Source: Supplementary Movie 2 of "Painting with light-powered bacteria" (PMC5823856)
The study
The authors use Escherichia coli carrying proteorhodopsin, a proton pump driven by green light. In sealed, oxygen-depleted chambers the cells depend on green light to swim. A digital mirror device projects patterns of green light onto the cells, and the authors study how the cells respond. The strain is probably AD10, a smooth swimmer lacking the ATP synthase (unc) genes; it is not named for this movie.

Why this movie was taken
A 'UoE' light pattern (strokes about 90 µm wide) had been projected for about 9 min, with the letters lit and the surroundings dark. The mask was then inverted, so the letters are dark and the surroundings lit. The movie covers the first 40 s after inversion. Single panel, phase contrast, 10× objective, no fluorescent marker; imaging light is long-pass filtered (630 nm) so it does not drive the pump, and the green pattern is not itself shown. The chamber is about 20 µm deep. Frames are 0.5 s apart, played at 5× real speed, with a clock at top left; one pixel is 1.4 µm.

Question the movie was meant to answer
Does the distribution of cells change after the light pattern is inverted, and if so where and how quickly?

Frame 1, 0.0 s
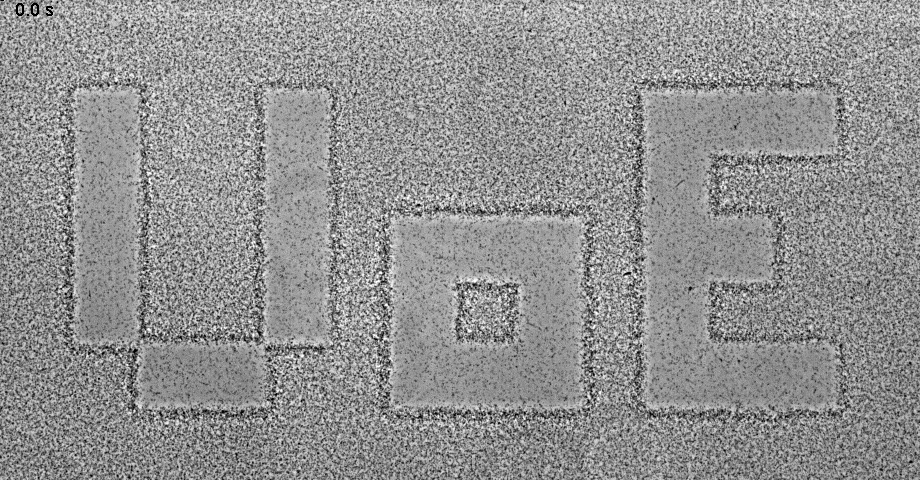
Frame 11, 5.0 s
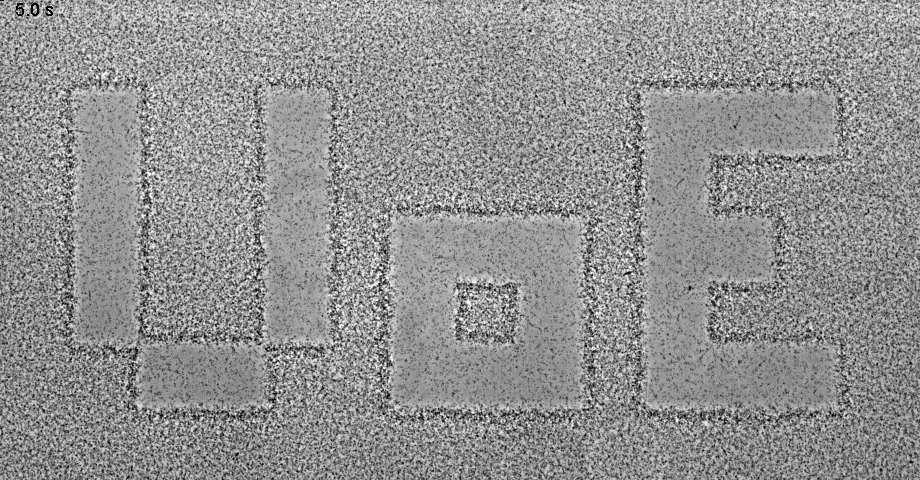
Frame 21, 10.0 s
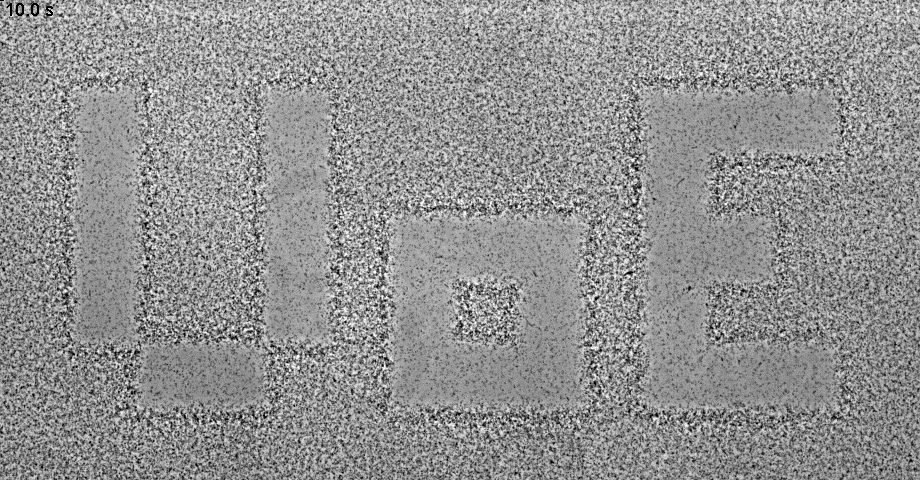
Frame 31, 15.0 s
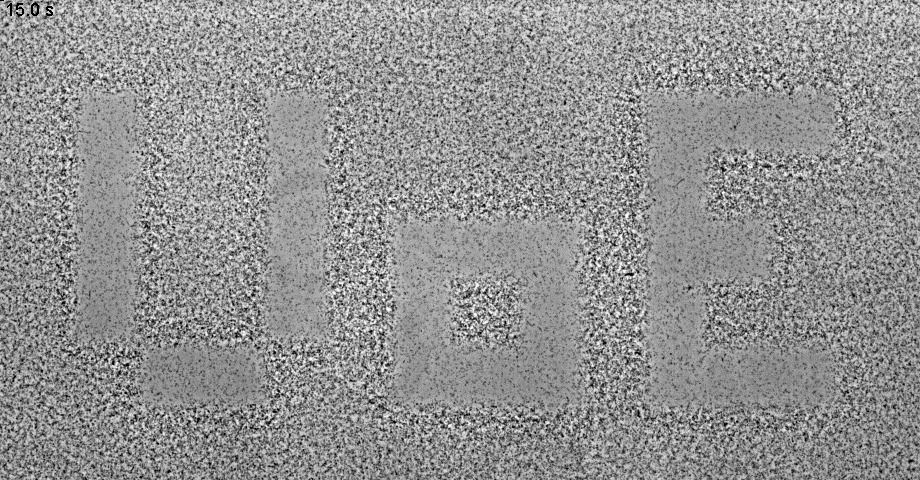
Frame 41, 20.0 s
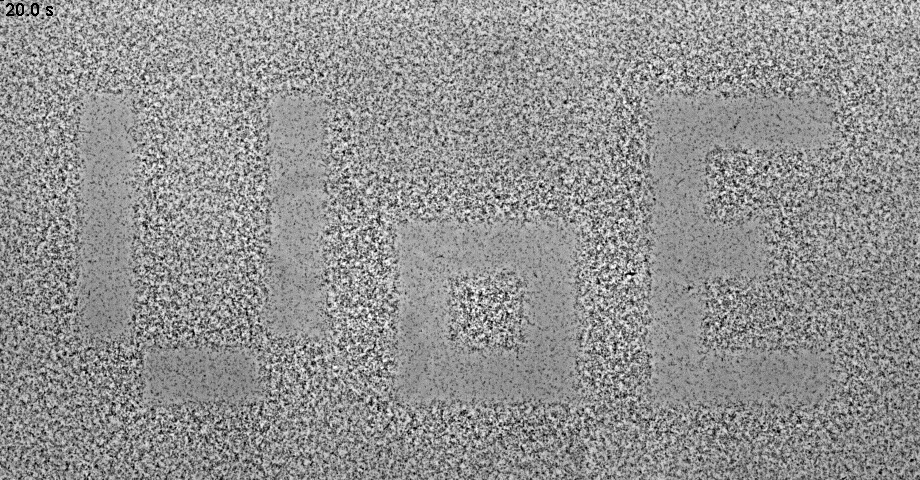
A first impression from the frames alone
Restart is gradual and still incomplete at 40 s, in contrast with shallow, apparently rapid stopping. Motion is measurable by 2-3 s but, by the earlier estimates, averages only about 0.5 µm/s at 5 s and 2.5-4 µm/s at the end, far below the nearly 30 µm/s quoted for AD10 at full light power (PMC6534614). The dark interior meanwhile gains few swimmers. This asymmetry matters for patterning because it sets how soon a new mask can be written, and its cause is not shown. Stator loss and recovery, slow voltage build-up, weak projected light or crowding remain possible.

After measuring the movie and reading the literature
Re-lit bacteria speed up slowly: already published
When green light returns, the stopped bacteria start moving at once but gain speed only gradually, and in the open areas are still speeding up 40 seconds later, just as the authors plot and explain in their own Figure 1.

Bacteria left dark for minutes do not spring back to full speed when light returns. What this movie cannot show comes first: it does not time stopping, because motile cells had already left the letters, and it carries no signal for voltage, stators or green light, so the cause is untested here.

The slow restart itself is solid. Of 239 separate patches outside the letters, all 239 gained speed from 0-6 s to 6-12 s, all 239 again by 15-25 s, and 234 again by 33-40 s, with medians of 0.46, 0.98, 2.00 and 3.31 µm/s. The same places, unlit in Movie 1, stayed at 0.2. The pooled rise is close to a straight 0.10 µm/s per second, and simulated movies show an instant restart would have been recognised. In Movie 1, 52 of 52 newly lit letter patches also accelerated. One part of the claim fails: the enclosed square levels off at about 2.5 µm/s (4 patches), so 'still rising at 40 s' applies to the open area only. Fast cells leaving first could explain that.

Texture builds just inside the dark letters while nothing changes more than 34 µm in. That fits rapid stopping but also follows from slow swimmers having gone only a short way.

The interpretation needs two corrections. The benchmark misleads: 28 µm/s is an extrapolated maximum and about 30 µm/s belongs to oxygenated cells; at about 5 mW/cm² the strain saturates near 9 µm/s. And the paper does address the cause. Figure 1a plots this slow start, with on-times of 30 s fresh and 74 s an hour later, and Figure 1b,c the fast stop. The text links the first to stators rejoining motors and the second to membrane discharge, and the Discussion draws the patterning consequence. Recovery within a second after brief dimming (Fig. 1d) and the mostly abrupt later intensity step in Supplementary Fig. 1 support the view that long darkness matters.

My curve agrees with the paper's aged-cell fit at three of four times, lies above it at 3 s, and is slower than the fresh-cell fit at all four. It shows no bend of its own, so no on-time can be fitted. Stator recovery is best at about 70%, on the paper's evidence; slow charging remains possible, and a review notes disagreement about whether stators leave when voltage collapses. Crowding is not excluded late, when dense places are slower, but they were not slower at 10 s.

A faster restart in recently lit edge cells is not established. What is left as new is only this movie's unplotted curve, so the finding scores low.

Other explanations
None of these can be excluded by the movie alone.

Slow voltage build-up (15%). For: proteorhodopsin is the only pump, and full re-energising from zero may be slower than small steps. Against: under 1 s RC estimate, tens of ms, about 1 s recovery after dimming.

Weak projected light as main cause (7%). For: intensity not given; it sets the final speed (Fig. 1a inset). Against: it lowers the ceiling, but the open area shows no ceiling by 40 s, and at about 5 mW/cm² the paper still sees a gradual rise.

Crowding (5%). For: dense suspension; and late in the movie the dense square and edge band are slower (2.25 and 3.14 µm/s at 39 s against 3.48 far away). Against: at 10 s they are not slower (1.38 and 1.33 against 1.08), and fast cells leaving the square first would give the same late slowing, as Supplementary Note 2 says for lit squares.

Gradual ramp of the projected light (2%). For: green light not recorded. Against: binary patterns are toggled; the rise repeats in Movie 1.

Measurement artefact (under 1%). Against: flat unlit control, 239 patches, and synthetic recovery.

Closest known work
Nearest: PMC5823856, the source (opened). Same strain, gradual start, fast stop, curve and proposed cause. Left as new: only the speed curve of this particular movie, which is not plotted.

PMC6092124 (opened at passages): E. coli speed after a light step has an under-1 s jump (44%) then a 35 s relaxation, the same up and down; attributed to ATP synthase and stators. Differs: two light levels, symmetric slow phase.

PMC6534614 (opened at passages): AD10, v_max 28 µm/s, fast stopping; no restart kinetics in the passages read.

PMC11114223 (opened at passages): single-motor proteorhodopsin response in tens of ms; slower earlier values put down to stator exchange.

PMC8076557 (opened at passages): review citing Tipping et al. 2013, stators dissociating over minutes after collapse of the proton motive force, and contrary results. The Tipping original was not found in the searchable set.

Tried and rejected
Edge versus far-field restart difference: vanishes within the plausible range of non-motile fraction and reverses late.

Apparent speeding up of the dark interior in 48 px patches: deep 32 px patches are nearly flat (correlation 0.80 to 0.74), so it came from swimmers near the boundary. The steady interior reading of about 0.45 µm/s is not speed: it is already there in the first seconds, and sparse cells give a noisier correlation than the dense control.

Saturating fits for Movie 2: no better than a line.

Movie 1 fitted time constants (20-27 s): not trusted, because fast cells leave narrow letters first.

Stopping time: not measurable.

